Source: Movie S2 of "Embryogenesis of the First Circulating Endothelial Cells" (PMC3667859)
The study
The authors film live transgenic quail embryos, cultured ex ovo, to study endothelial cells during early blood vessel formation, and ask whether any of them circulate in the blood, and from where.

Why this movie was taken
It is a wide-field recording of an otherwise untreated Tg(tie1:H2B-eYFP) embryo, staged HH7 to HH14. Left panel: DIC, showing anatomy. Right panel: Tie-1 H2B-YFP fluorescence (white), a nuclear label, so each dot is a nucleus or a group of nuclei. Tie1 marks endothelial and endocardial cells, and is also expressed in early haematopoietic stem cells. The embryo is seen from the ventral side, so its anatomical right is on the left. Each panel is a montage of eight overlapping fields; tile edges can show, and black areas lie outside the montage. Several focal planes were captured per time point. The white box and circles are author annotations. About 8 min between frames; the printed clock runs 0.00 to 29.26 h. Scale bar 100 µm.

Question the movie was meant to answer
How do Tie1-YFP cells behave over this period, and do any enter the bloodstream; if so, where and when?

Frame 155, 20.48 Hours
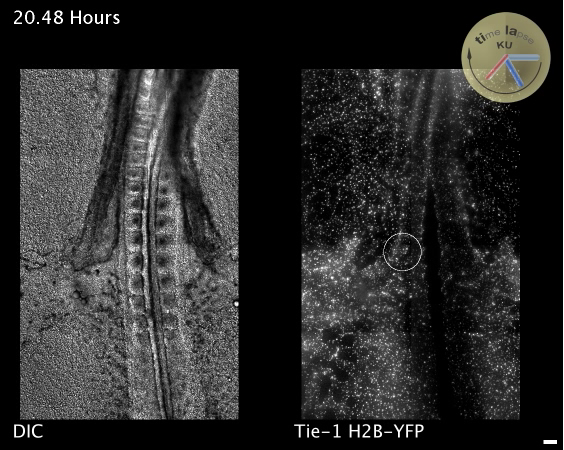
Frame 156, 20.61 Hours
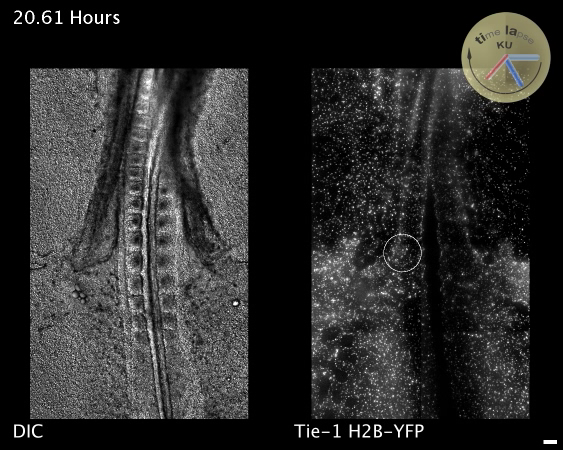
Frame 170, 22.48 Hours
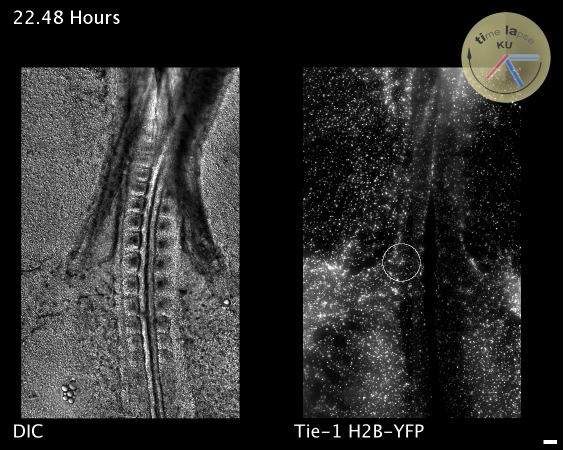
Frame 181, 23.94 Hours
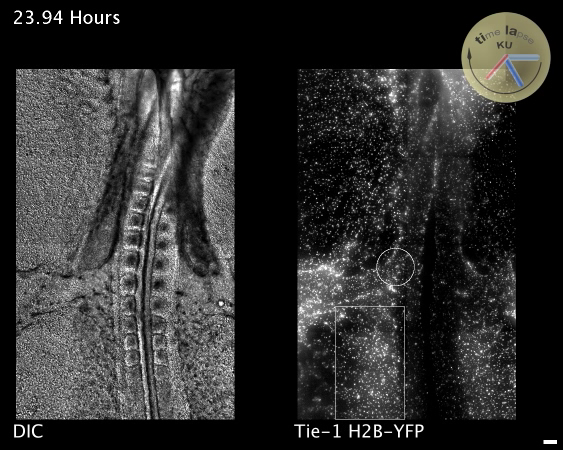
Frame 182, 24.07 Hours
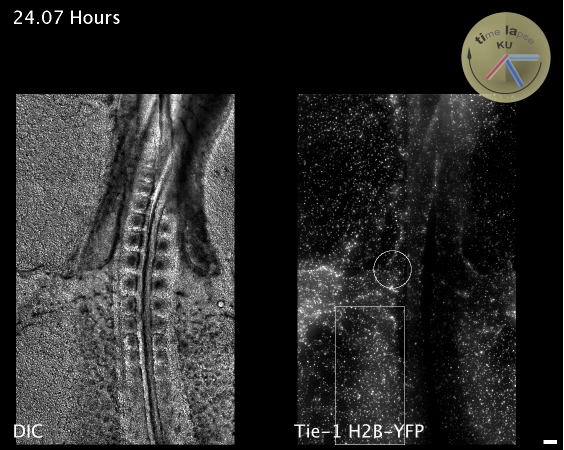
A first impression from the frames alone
The earliest mobile Tie1 cluster moves toward the body, apparently merges with resident nuclei and stays. Notes: a cluster appears at 22.75 h, moves about 80 µm toward the fold by 23.15 h and merges with nuclei there, which remain brighter. Nearby nuclei hardly move. This is about 3.5 h before the first tracked box event, and its direction is opposite: inward here, outward in the box. Known: venous return approaches the heart inflow, while vitelline arterial flow leaves the trunk. Inference: mobile Tie1 cells may leave on the arterial side, return on the venous side and lodge again in a vessel wall. A single event cannot prove retention.

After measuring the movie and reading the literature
Drifting vessel-cell clump lodges beside the embryo
In one film of a quail embryo, a single bright clump of vessel-type cells appears suddenly beside the body, drifts about 0.09 mm inward in under an hour and stays at the body edge for at least 0.8 h, which fits the blood-borne clumps the authors describe as swept toward the heart and temporarily trapped.

As blood begins to flow in a quail embryo, clumps of cells carrying an endothelial marker are shed and carried through the vessels. The first reader picked one clump that seemed to travel inward and stay. Three tests needed for the larger claim failed or could not be run: the box events were not mainly outward, no other movie gave a measured repeat, and the clump cannot be followed past a re-framing.

The event itself is real, for one cluster in one embryo. Nothing special is at the site at frame 171; at frame 172 (22.74 h) a bright clump is there, and it moves to the bright strip at the body edge within three to four frames. Relative to local tissue it moved about 90 µm, mostly medially. It is the strongest new bright object in frames 66-221, scoring 90 where the anterior region usually gives about 15. Its starting place darkens and the arrival place steps up, while points about 15 px along the strip do not.

It is seen to stay 0.8 h, to 23.94 h. At frame 182 the montage edge cuts through the spot and the display dims; a bright spot continues to about 26.9 h, but its identity is unproven. The strip was brightening before the clump came, so folding or focus accounts for part of the lasting light. 'Earliest' is true only for conspicuous clumps.

The best explanation, about 65%, is a blood-borne clump rolling toward the heart inflow and jamming. Vessel, vein and flow are inferences from position and direction; DIC resolves no lumen here. The speeds exceed the 0.01 µm/s given for endothelial crawling and bracket the paper's rolling cell, 0.04 µm/s. Incorporation into the wall is possible but untested.

The directional contrast fared badly. Of ten posterior right-side tracks that moved at least 5 px sideways relative to tissue, seven went medially and three laterally. In Movie S7, the one cluster I tracked moved with its tissue, so I do not claim a repeat.

The paper already describes the behaviour: clusters swept into the presumptive sinus venosus, tumbling toward the heart and becoming trapped (S7 legend), free clusters in the great vessels at 22-29 h (S2 legend), and temporary trapping at bottlenecks (Discussion). Mouse work infers recruitment of circulating progenitors into embryonic endocardium. What is left as new is one clump followed to a stop; photoconversion would be needed to show retention.

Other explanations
1. Trapping followed by true incorporation into the vessel wall (the reader's 'lodge again'): about 10%. For: a bright spot may persist about 4 h. Against: identity is lost at the re-framing and no flattening can be seen at 7 µm/px; trapping explains the same pixels.
2. Focus, z-plane choice or fold condensation: about 10% for the whole event, likely for part of the arrival-site light. For: algorithm-selected z-planes; brightening before arrival. Against: a compact object translates over four frames, its start site empties, and nearby strip points show no step.
3. Active migration of a cell group, or a macrophage-like cell, outside the lumen: about 10%. For: no lumen is resolved, and the first 16 min are slow (0.03 µm/s). Against: sudden appearance and the fast step.
4. Fluorescent debris on the surface: about 5%. For: mobile bright DIC debris occurs elsewhere. Against: no matching DIC object was seen here.
5. Arterial exit and venous return as a circuit: not testable; no cell is followed between sides. Its directional premise came out against: 7 of 10 posterior tracks moved medially, not outward. The anterior region gave only this one moving track.

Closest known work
PMC3667859 (source, opened) is nearest: same line and same kind of behaviour (venous clusters rolling heartward and trapped). Left as new: only that one particular cluster in Movie S2 was followed to a stop for at least 0.8 h.
PMC2939056 (opened at search terms): the same Tie1:H2B-YFP quail; lateral vascular network rearrangement and immigration from the area opaca; no lodging of a blood-borne cluster in the passages read.
PMC5341067 (opened at search terms): mouse erythro-myeloid progenitors leave the endothelium within a frame; EMP-derived cells move along embryonic vessels; raised CSF1R+ cells localise to the venous plexus. Different species and marker.
PMC7290801 (opened at search terms): mouse G2-GATA4 lineage; infers recruitment of circulating progenitors to the embryonic endocardium by lineage and cell injection, not live tracking.

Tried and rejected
An earlier claim that S7 repeats the behaviour: the S7 cluster I tracked moved (-33, +9) px while surrounding tissue moved (-32, 0), so at most about 9 px is its own motion; withdrawn. First detector runs used the wrong panel edge or a loose threshold and were caught by a moving annotation edge at frame 156; corrected in a check. Automatic S7 links mixed tissue and cluster motion. A tissue-corrected S7 tracker returned no output. Tracking the main cluster past frame 205 jumps to another object at 209. The direction count is automatic, with 25 detections and short tracks; it may count one object more than once and cannot establish flow direction.

